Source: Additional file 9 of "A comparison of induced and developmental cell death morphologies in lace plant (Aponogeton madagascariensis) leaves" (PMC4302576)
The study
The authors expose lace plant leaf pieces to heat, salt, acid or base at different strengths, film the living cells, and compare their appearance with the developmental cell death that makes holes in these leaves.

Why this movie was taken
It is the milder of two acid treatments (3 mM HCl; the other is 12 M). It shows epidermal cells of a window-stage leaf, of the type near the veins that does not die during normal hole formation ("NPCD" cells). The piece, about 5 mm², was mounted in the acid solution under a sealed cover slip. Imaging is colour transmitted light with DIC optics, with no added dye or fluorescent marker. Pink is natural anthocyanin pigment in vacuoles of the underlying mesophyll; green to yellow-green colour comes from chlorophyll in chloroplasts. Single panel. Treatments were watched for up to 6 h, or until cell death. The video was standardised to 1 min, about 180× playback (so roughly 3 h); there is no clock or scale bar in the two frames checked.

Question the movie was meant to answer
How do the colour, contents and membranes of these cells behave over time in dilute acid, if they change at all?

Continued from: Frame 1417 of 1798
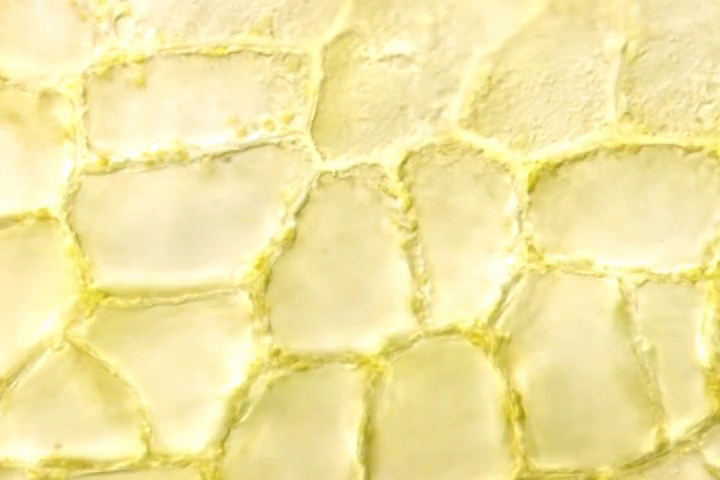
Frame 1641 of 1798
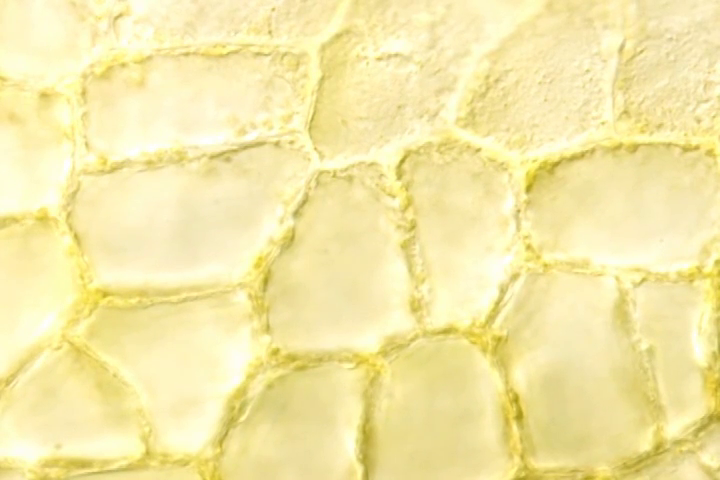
The epidermal cells show no active movement for about 22 minutes (estimated from playback speed), which is much stronger evidence of death than the previous half-minute. Early in the treatment, a similar interval was enough for a chloroplast cluster to disperse and strands to form. Now the plastid material along the central cell's right wall, the granules over the upper cells and the band inside the upper-left cell's lower wall keep their places, apart from small shared drift. Actin-myosin transport has probably ended for good; the authors' untreated cells, by contrast, keep streaming for six hours.

No continuing decay can be separated from brightening. Plastids in the rectangular cell along the upper left look slightly paler, but plastid material around the central cell fades to the same small extent as the whole field lightens, so exposure can explain it. The remnants seem stable once the cells have collapsed.

The wall network keeps its polygonal form because cellulose walls can hold shape without turgor; I was wrong earlier to treat cell outlines as support for viability. The unchanging band shows no ongoing retraction, but cannot exclude a completed one.

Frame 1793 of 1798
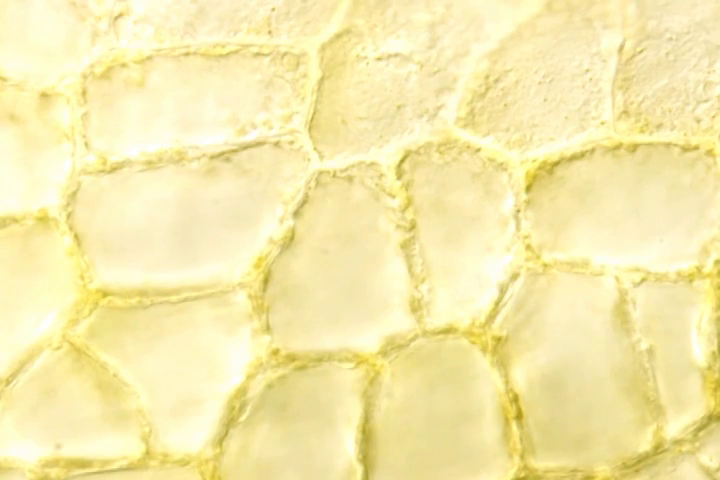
The epidermal cells show no active change over these last 15 minutes or so (estimated from playback speed), and that continued stillness further supports their death. Plastid remnants on both sides of the central cell, the granules over the upper cells and the band in the upper-left cell all keep their arrangement, and no strand or cytoplasmic pool forms. The field lightens slightly as a whole, clear cell faces included, so pigment loss cannot be separated from exposure, and the remnants show little further breakdown.

Across the movie, dilute acid first left the cells streaming at full pace for about a quarter of an hour. Organelle speed then declined steadily for about an hour, well before the authors' slowdown label. Vesicles, rounded outlines and paling tint followed, and finally a wave of epidermal collapse crossed the tissue together with the loss of mesophyll anthocyanin. Gradual proton entry overwhelming pumps and buffering would explain that delay, though pH and ATP were not measured. Most plastid material still lines the walls, so these cells ended without obvious widespread protoplast retraction; the unchanged upper-left band remains ambiguous.

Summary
Each epidermal cell is mostly vacuole, with cytoplasm and chloroplasts pressed against the wall. Membranes and proton pumps separate its compartments, and ATP-driven actin-myosin transport probably moves the cytoplasm. Times are estimated from playback speed.

For about 13 minutes in acid the cells streamed at full pace. Organelle speed then fell steadily: about half by 24–30 min, a quarter by 48 min and less than a tenth by 71 min, when the authors label a slowdown. Untreated cells in their control also slow early, but settle near 60% and stream for six hours. While slowing, the acid-treated cells formed strands. From about 72 to 114 min, clear vesicles swelled, vacuolar outlines rounded, granules spread and anthocyanin tint paled; the authors label tonoplast rupture at about 99–113 min, partly blurred by focus changes. From about 119 to 133 min, abrupt reorganisation crossed the epidermis from right to upper left as the tint vanished. Afterwards nothing moved actively until about 179 min, indicating death. Gradual proton entry overwhelming pumps and buffering would explain the delay, but pH and ATP were not measured.

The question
The movie answers the question partly. Colour is clear in outcome: anthocyanin tint is nearly steady until about frame 500, pales gradually by 1129, survives mainly at the upper left at 1257 and is gone by 1413, while green-yellow plastids become yellow. Pheophytin formation is plausible, but brightening prevents a pigment measurement. Contents are also clear: chloroplasts and cytoplasm move freely at frames 1–130, slow continuously to about 820 and stay still from about 1413. Membranes are least certain. Outline change at frames 1111–1126 fits the labelled tonoplast rupture, but refocusing by 1141 weakens the granule evidence. The sudden disorder of wall linings at 1195–1330 is the stronger sign of general collapse. Widespread protoplast retraction is not obvious, and one band in the upper-left cell remains ambiguous.

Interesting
First, mesophyll anthocyanin disappears as a front, without visibly reddening, and the epidermal cells collapse in nearly the same order (frames 1141–1345). Vacuoles may fail in sequence, diluting pigment or exposing it to less acidic sap; the front could follow acid entry from a cut edge. The authors' 12 M acid movie keeps its pink at death, so acid alone does not bleach it. I am confident of the fading and its order, less of the cause. Ratiometric pH imaging, a tonoplast-GFP line and bath spectroscopy would test this.

Second, streaming fades gradually long before any membrane visibly fails (frames 130–820). Falling cytosolic pH, ATP shortage, raised calcium or, at first, mounting could do this. I am confident of the decline, unsure of the trigger. Cytosolic pH, ATP and calcium reporters with matched untreated pieces would separate these.

Third, dead cells leave plastid remnants along the walls rather than a collapsed central mass (frame 1793). Acid may fix cytoplasm in place, or rupture may remove the force needed for retraction. I am fairly sure of the pattern, unsure of the mechanism. Plasma membrane dye and through-focus imaging across acid doses would help.

